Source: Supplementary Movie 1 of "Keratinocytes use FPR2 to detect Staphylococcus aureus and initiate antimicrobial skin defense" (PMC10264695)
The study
The authors activate or block formyl-peptide receptors (FPR1, FPR2) in human keratinocytes, mouse skin and human skin explants, and test effects on cytokine release, proliferation, gap closure and Staphylococcus aureus colonization.

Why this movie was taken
It is part of the wound gap assay. Undifferentiated N/TERT-1 cells (immortalized human keratinocytes) were grown on collagen-coated glass around a culture insert; removing the insert left a cell-free gap. Columns: vehicle control (left), 10 nM PSMα3, a staphylococcal peptide ligand of FPR2 (middle), and 10 nM PSMα3 plus 1 µM WRW4, an FPR2 inhibitor (right). Top row: phase contrast. Bottom row: the same cells with nuclei stained by Hoechst (live-cell DNA dye); purple circles mark detected nuclei, and superimposed tracks are coloured by total distance travelled by each nucleus (blue 0 µm, red 500 µm). One frame every 10 min for 12 h; clock in hours at top left. Scale bar 500 µm.

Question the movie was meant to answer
Do the FPR2 ligand, and the ligand together with the FPR2 inhibitor, change how keratinocytes move and how the gap area changes over time, compared with control?

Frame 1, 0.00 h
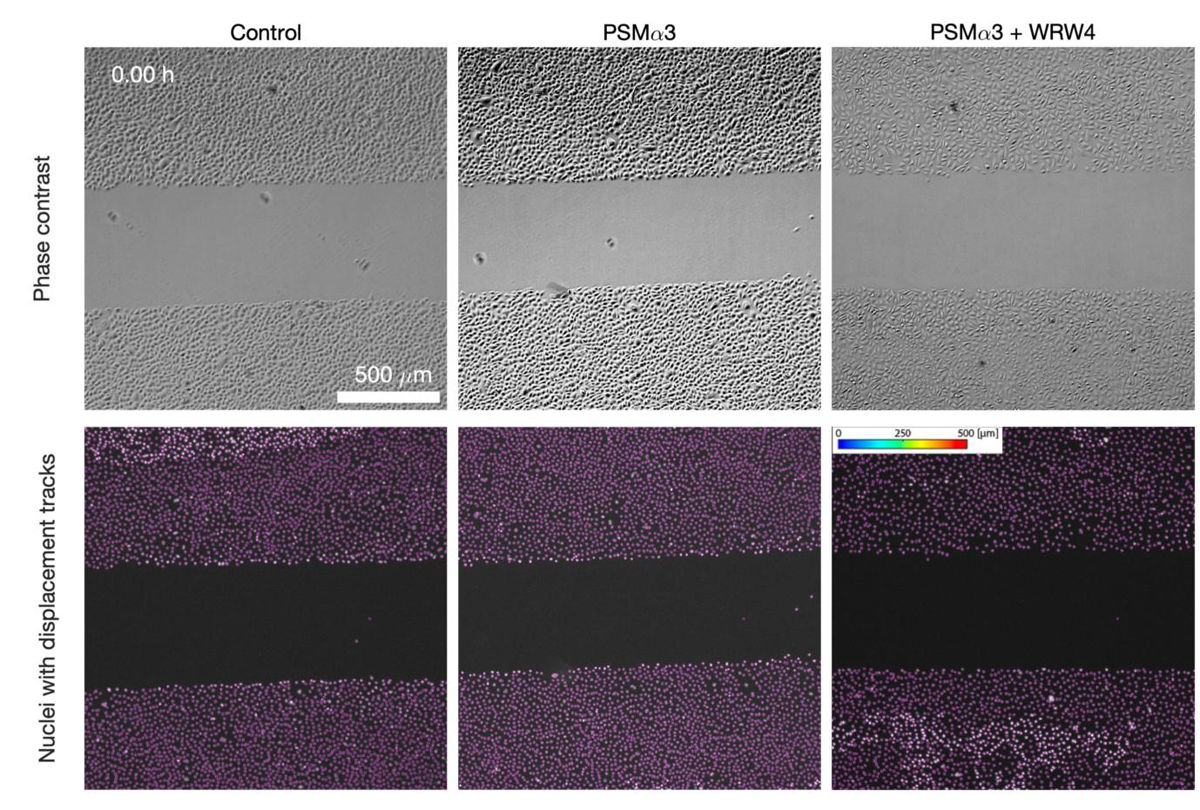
These undifferentiated N/TERT-1 keratinocytes form two sheets on collagen facing an empty strip, a model of the basal epidermal cells that re-cover a wound. In keratinocyte sheets generally, cells freed on one side polarize toward the gap. Rac- and actin-driven lamellipodia grip collagen through integrins, and cell-cell junctions pass the pull to followers, so the sheet advances largely by migration, with division adding cells over longer times. FPR2 is a Gi-coupled receptor that senses staphylococcal PSMs at nanomolar levels (PMC10669503) and can activate PI3K, Akt and ERK (PMC6884478), pathways that could drive protrusion. The experiment asks whether PSMα3 speeds keratinocytes through FPR2, in which case WRW4 should cancel the gain.

The sheets have not yet begun to close the gap: their margins are nearly straight, as the insert left them, and no nucleus has a track. Because the insert was lifted rather than scraped, few edge cells should be injured. Only a few isolated nuclei lie inside the gaps, probably stray cells. Between facing edge nuclei the gap is about 540 µm with PSMα3 and about 600 µm in the other two. Cell density also differs: roughly 1,200 nuclei per mm² with PSMα3, 1,050 in control and 900 with PSMα3 + WRW4. Both matter, because crowding, cell supply and distance affect closure independently of FPR2.

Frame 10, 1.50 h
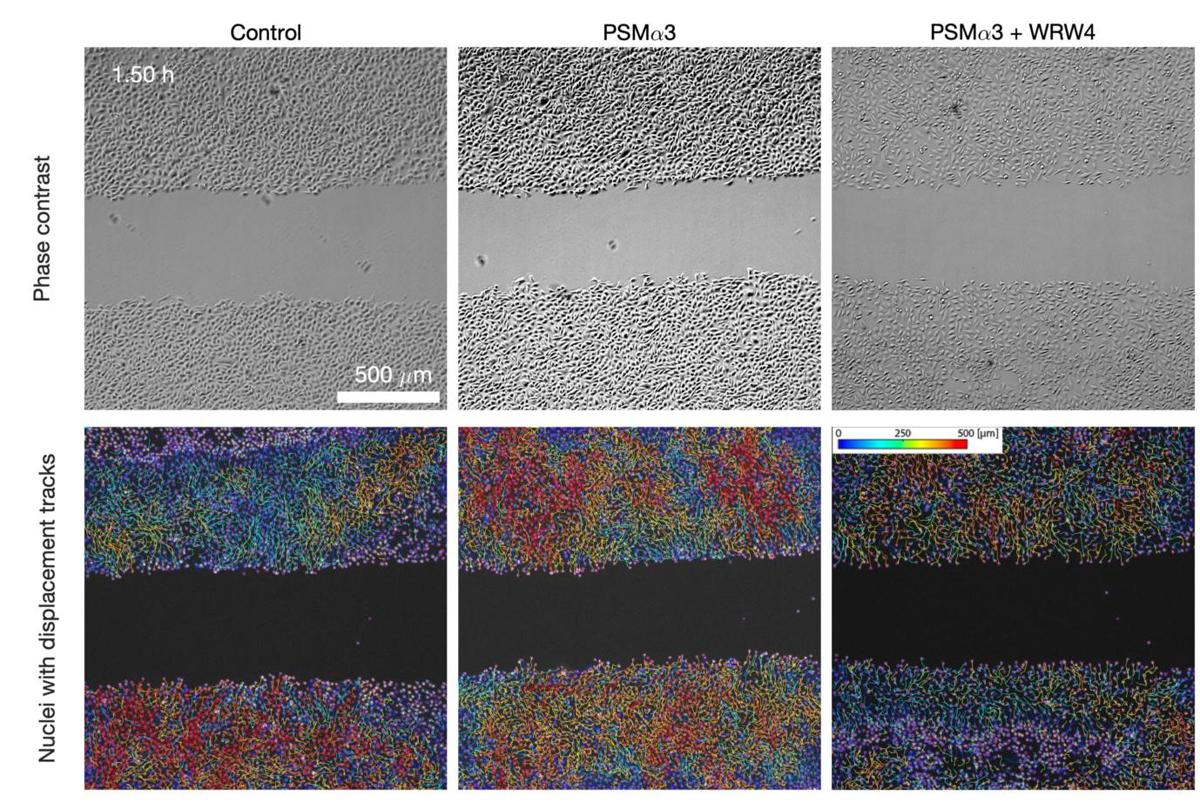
The keratinocytes have started collective migration in all three conditions. For roughly the first half hour the control and PSMα3 margins barely shift, probably the time needed to build lamellipodia and new integrin adhesions on collagen, whereas the WRW4 edges are already creeping forward. All margins then turn ragged as edge cells extend into the gap, most clearly along one PSMα3 margin. By 1.5 h the gap has narrowed by about 100 µm with WRW4, 65 µm with PSMα3 and 45 µm in control, too soon for division to contribute much.

Cells deep in the sheets move too, at roughly 20–30 µm/h. Neighbouring nuclei leave short, locally aligned tracks, often curving rather than pointing at the gap, as expected for cells coupled by cadherin junctions.

The sparser WRW4 sheets therefore lead, and PSMα3 is only slightly ahead of control. In other epithelia, less crowded cells migrate faster (PMC5990758), so density may explain this early order better than FPR2 does. Track colours do not report distance already covered: tracks coded for about 500 µm appear within 20 min on tiny paths, so the colour probably encodes each track's total over the whole movie.

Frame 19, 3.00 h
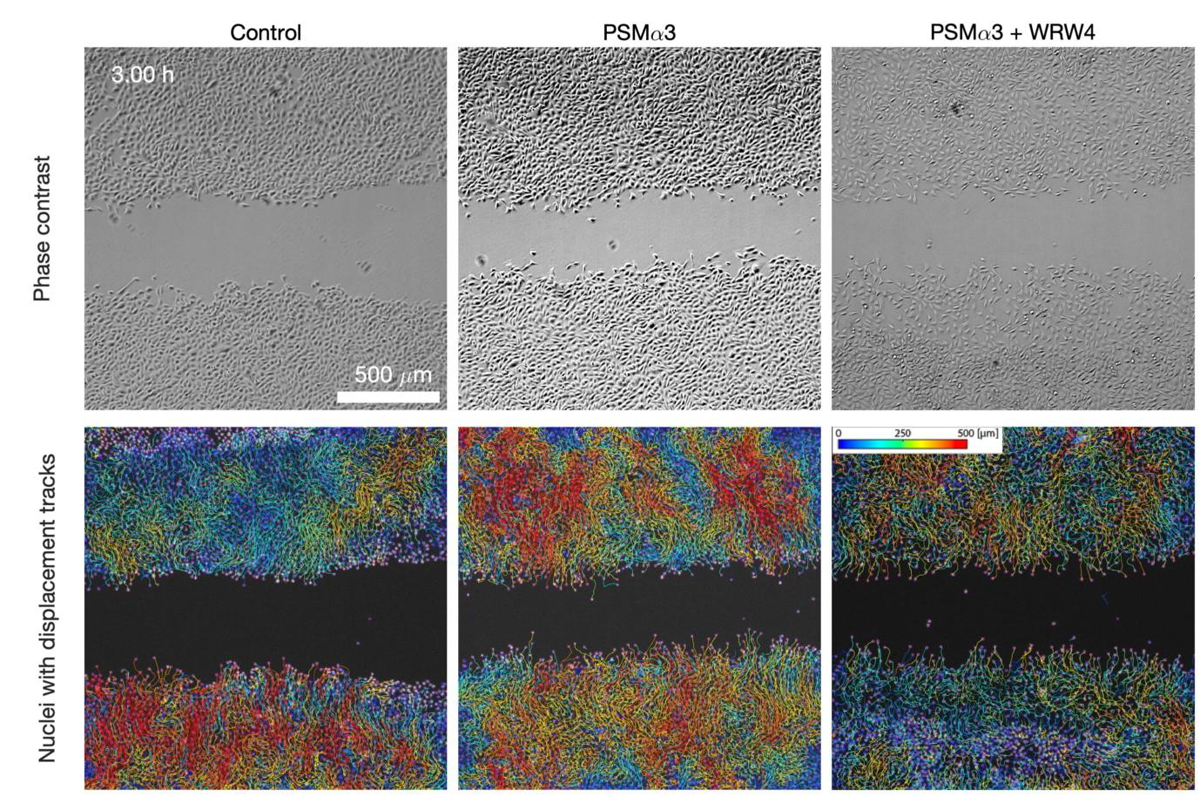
The keratinocyte sheets have moved from starting up to steady advance, and PSMα3 is now clearly the fastest. Single cells and small groups lead from the margins, most conspicuously with PSMα3, making the front jagged. Behind them, deep cells have turned toward the gap: in both PSMα3 sheets and one control sheet they flow at about 30 µm/h, probably through junctional pulling combined with their own traction on collagen. The other control sheet is the exception, its deep cells averaging only about 10 µm/h toward the gap.

Over this interval the gap narrows by about 140 µm with PSMα3, evenly along its length, 110 µm with WRW4 and 80 µm in control, where one end barely advances. That fits FPR2 promoting protrusion, although much of control's deficit comes from one sheet and one end.

WRW4 has not visibly cancelled the gain: thanks to its early start, its total advance of about 200 µm equals that of PSMα3. Its front cells are elongated and loosely spaced, with small cell-free spaces opening among them, while cells farther back stay more crowded, suggesting that the sheet thins as it spreads. Low density could hide FPR2 inhibition, so advance alone cannot yet settle the receptor's role.

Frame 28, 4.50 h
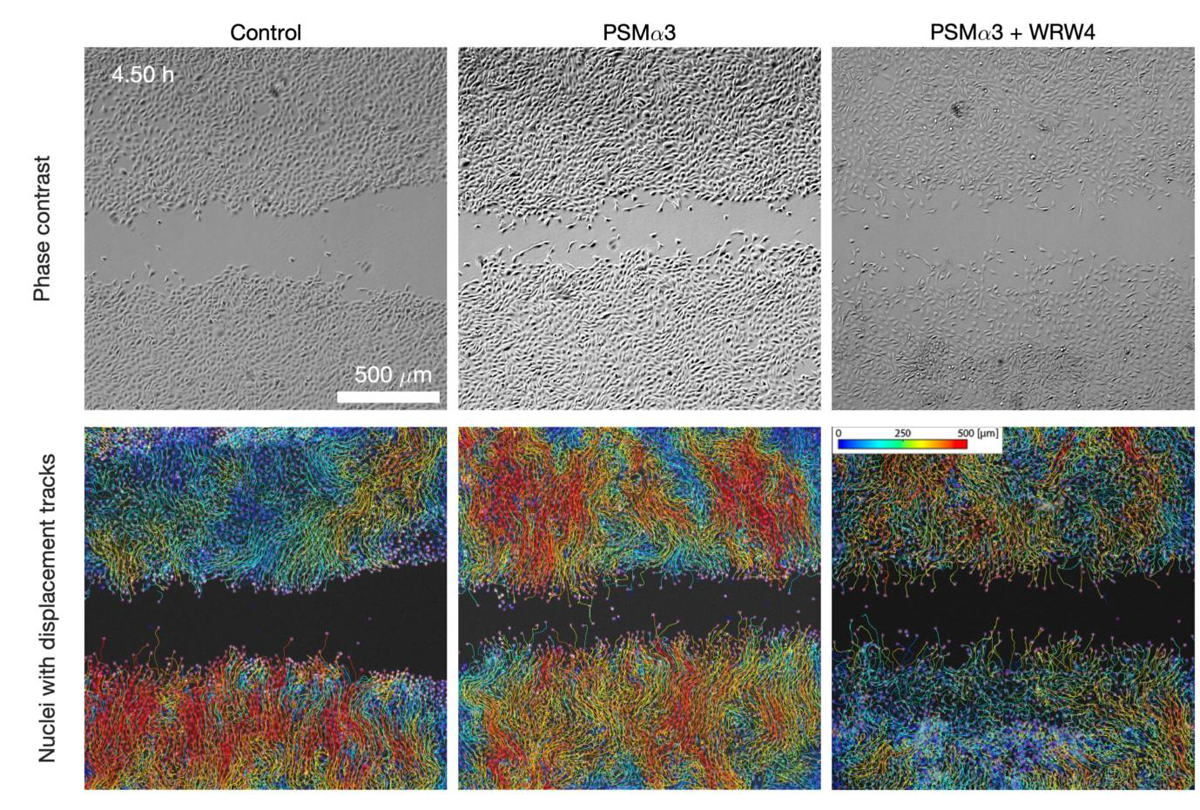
The PSMα3 and control keratinocytes keep moving into their gaps, but the WRW4 sheets lose speed. From about 3.5 h their closure falls to less than half its earlier rate, only about 50 µm over this interval, against about 125 µm with PSMα3 and 90 µm in control. Cells just behind one WRW4 margin slow to roughly 10 µm/h while loose, elongated cells detach ahead of it. This is when FPR2 inhibition would first be apparent, but a sheet too thin to transmit pull would slow too.

With PSMα3 the gap is down to about 200 µm, and loose, elongated cells are scattered across it. Some carry tracks leading back to a margin, so they have migrated out. Others have no visible track and could be strays that settled there. Such scouts probably pull strongly on collagen while their cadherin contacts loosen. WRW4 fronts scatter as well, and a few control cells break ahead, so dispersal is not clearly FPR2-dependent.

Deep followers hold about 30 µm/h toward the gap in both PSMα3 sheets. In control, one sheet matches them at 34 µm/h while the opposite sheet manages only 7, variation as large as that between treatments.

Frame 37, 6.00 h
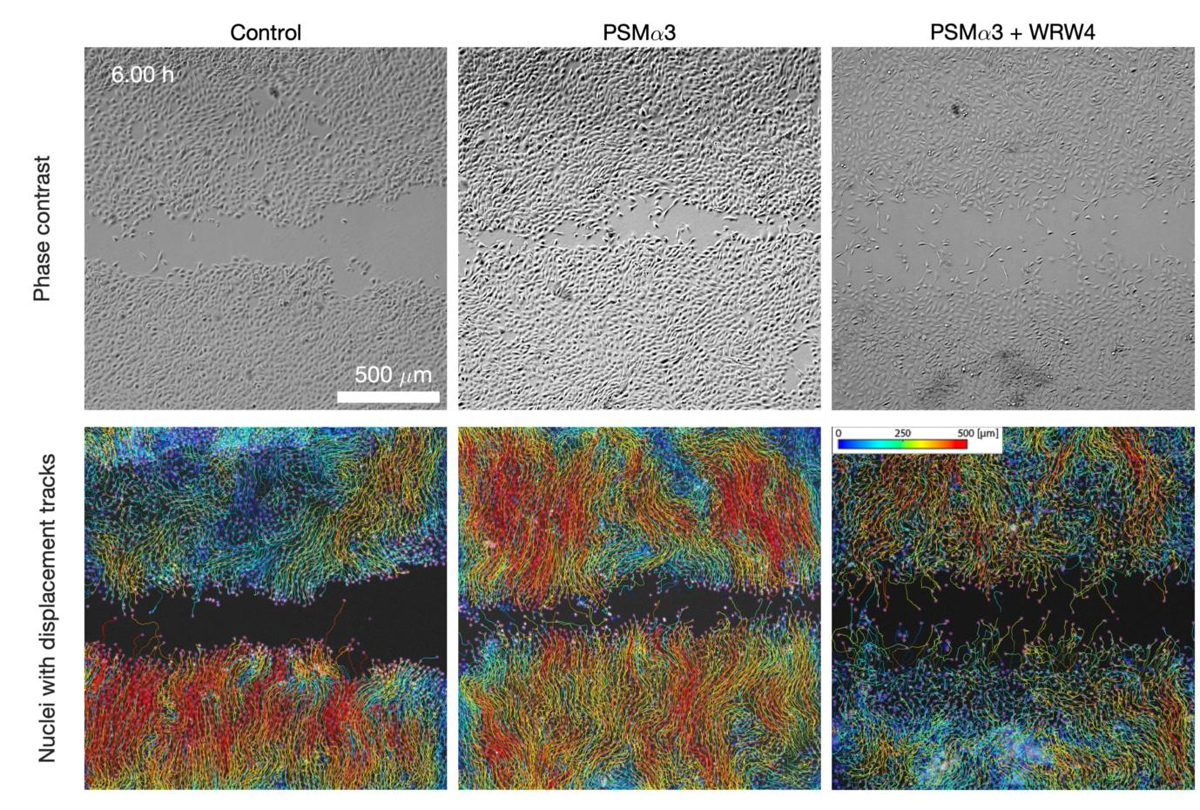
The PSMα3 sheets are meeting, while the other two conditions remain well short of closure. Its margins already touch in places, and scouts nearly bridge the narrow stretches between, leaving one opening up to about 200 µm wide. Sheets advancing behind are absorbing the scouts, and deep cells still stream toward the gap at about 35 µm/h, so followers keep supplying the front. Control remains open by roughly 200 µm along most of its length and about twice that at the lagging end, although one scout has nearly crossed.

With WRW4, many elongated cells enter the gap on long, often bent tracks, but the compact margins advance little. Cells just behind one of them are almost stationary, and those behind the other move at only about 15 µm/h. Individual motility therefore persists while coordinated advance stays weak, and the WRW4 lead over control has gone. FPR2 inhibition could explain this, but sparse cells with few junctions would probably scatter too.

Hoechst-bright material far behind one WRW4 front draws together into dark clumps over the sheet, probably piled or loosely attached cells. Small cell-free holes appear behind the control and PSMα3 fronts, suggesting that spreading is outpacing cell supply.

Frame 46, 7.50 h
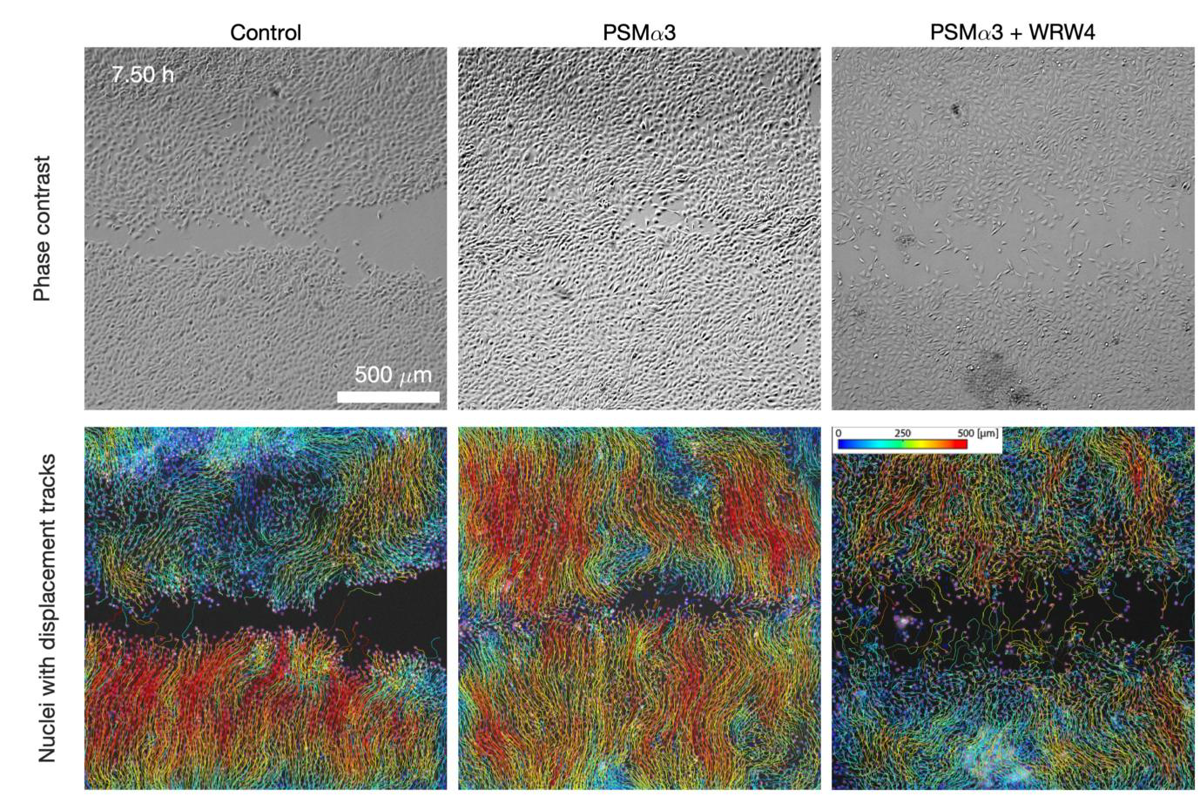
The PSMα3 sheets have now met along most of the wound, leaving one irregular opening roughly 100 µm wide. Scouts and followers have merged there into a nearly continuous layer, still loose along the seam. Contact has not slowed these cells: they keep about 40 µm/h at the seam, while more of their motion turns sideways along it. Opposing cells are probably rebuilding cadherin junctions, though these are not visible here.

Control also narrows, by about 100 µm at its faster end, where roughly 120 µm remains. A bulge from one sheet almost reaches the other, while the lagging end stays near 350–400 µm. Behind that bulge, cells of the slower sheet circle in a pair of oppositely turning vortices instead of heading for the gap. PSMα3 still leads, but its narrower start helped, and local control advance can be similarly fast.

With WRW4, more elongated cells occupy the gap on winding tracks, and the compact margins still creep, at roughly half the speed of the PSMα3 sheets or less. Low density remains a confounder. The dark clumps are probably loose aggregates, including dead cells: one small Hoechst-positive clump crosses about 600 µm in 20 min, far faster than keratinocytes crawl, then settles inside the gap.

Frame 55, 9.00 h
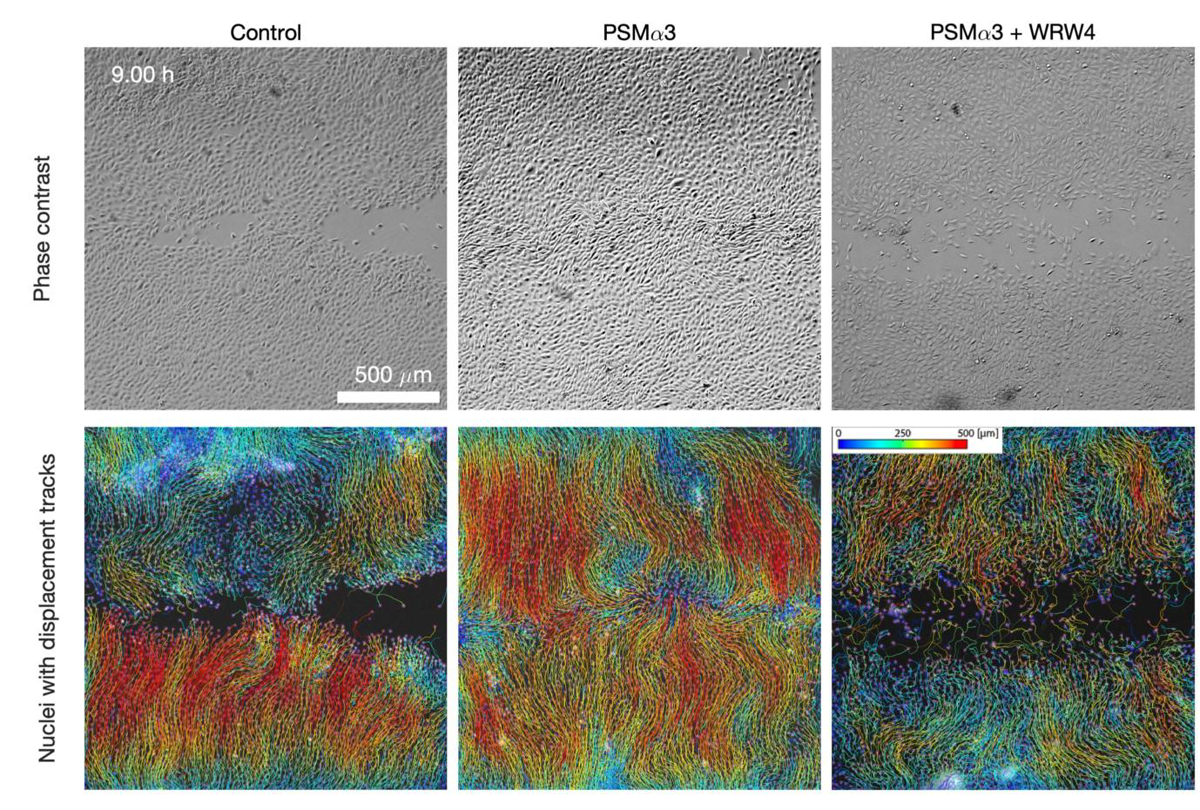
The PSMα3 keratinocytes have closed their wound: the last opening fills by about 8.5 h, leaving a continuous layer with a crowded seam. There, cells turn sideways and squeeze along the seam, fitting contact that redirects protrusions once opposing cells touch. They do not slow, keeping about 40 µm/h with more than half of that motion now along the seam, so the many low-distance tracks there are mostly nuclei first tracked late. Where two streams collide, a swirl begins to form.

In control, the advancing bulge has joined the opposite sheet, splitting the gap into a narrow pocket and a wider opening at the lagging end. Holes behind its front have largely filled. Vortices still turn in the slower sheet at about 15 µm/h, so its front half advances little, while cells farther back now stream toward it at over 30 µm/h and crowd behind. This may explain part of the lag.

With WRW4, elongated cells are filling in ahead of the margins, which now lie between about 100 and 350 µm apart. Both sheets have begun to pick up speed, so coordinated advance was weakened rather than arrested. WRW4 still lags, consistent with FPR2 inhibition, but sparse seeding remains an alternative.

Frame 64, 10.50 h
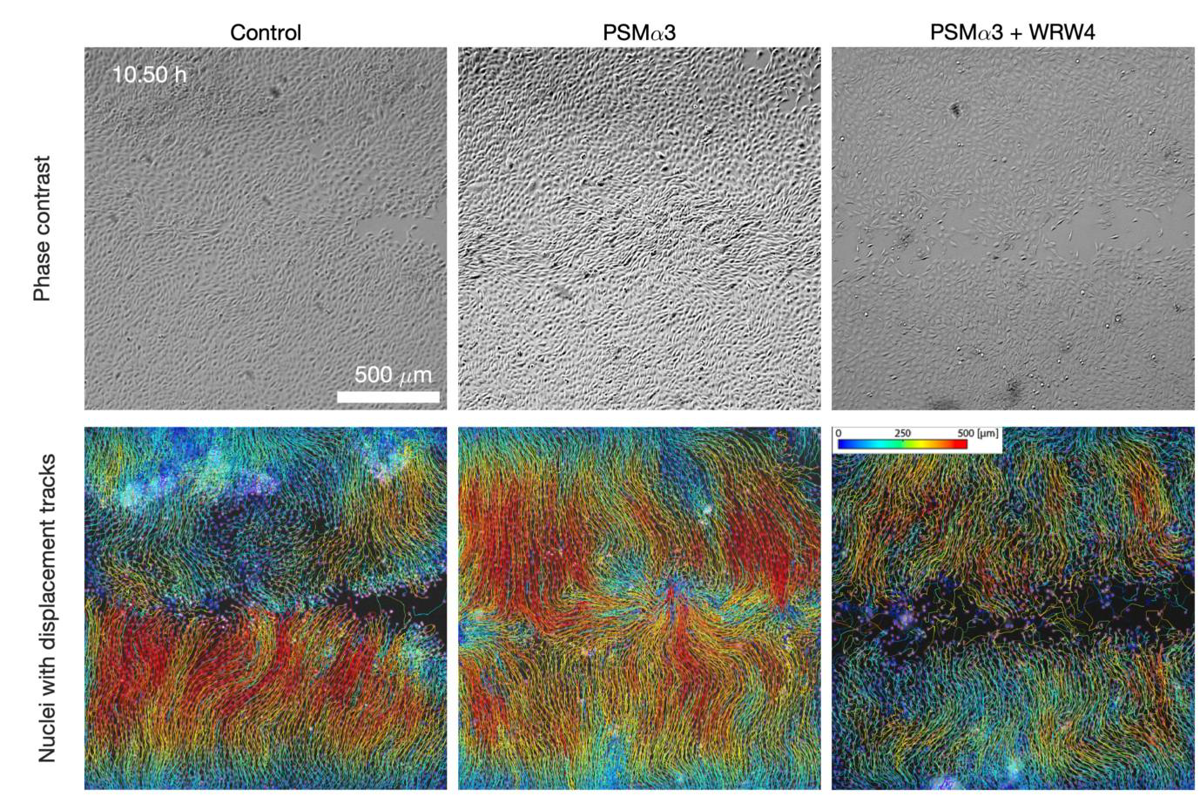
The PSMα3 keratinocytes keep flowing after closure, so contact has redirected their movement rather than stopped it. Followers still press in at 40–50 µm/h, the crowded seam broadens, and about two thirds of the motion there runs along it. Where two streams met head-on, cells now circulate in a vortex about half a millimetre across, at about 30 µm/h: incoming flow with no free space left must turn. Far behind one front, bare patches first seen at about 7.5 h persist and change shape. Cells ahead of them move faster than cells behind, so the sheet is probably being stretched there, although local detachment is possible.

Control has nearly caught up: its narrow pocket has sealed into a thin seam, leaving one opening roughly 100–150 µm wide at the lagging end. The vortices in its slower sheet are fading, and that sheet as a whole now moves toward the gap at about 30 µm/h. Circling trails remain drawn there, but they are mostly earlier motion.

With WRW4, a tongue of cells bridges part of the gap and both sheets advance at over 30 µm/h, leaving openings up to about 250 µm wide. Closure is therefore delayed, not abolished. That fits reduced FPR2-driven advance, but control's delayed progress and the sparse WRW4 seeding keep the receptor's contribution uncertain.

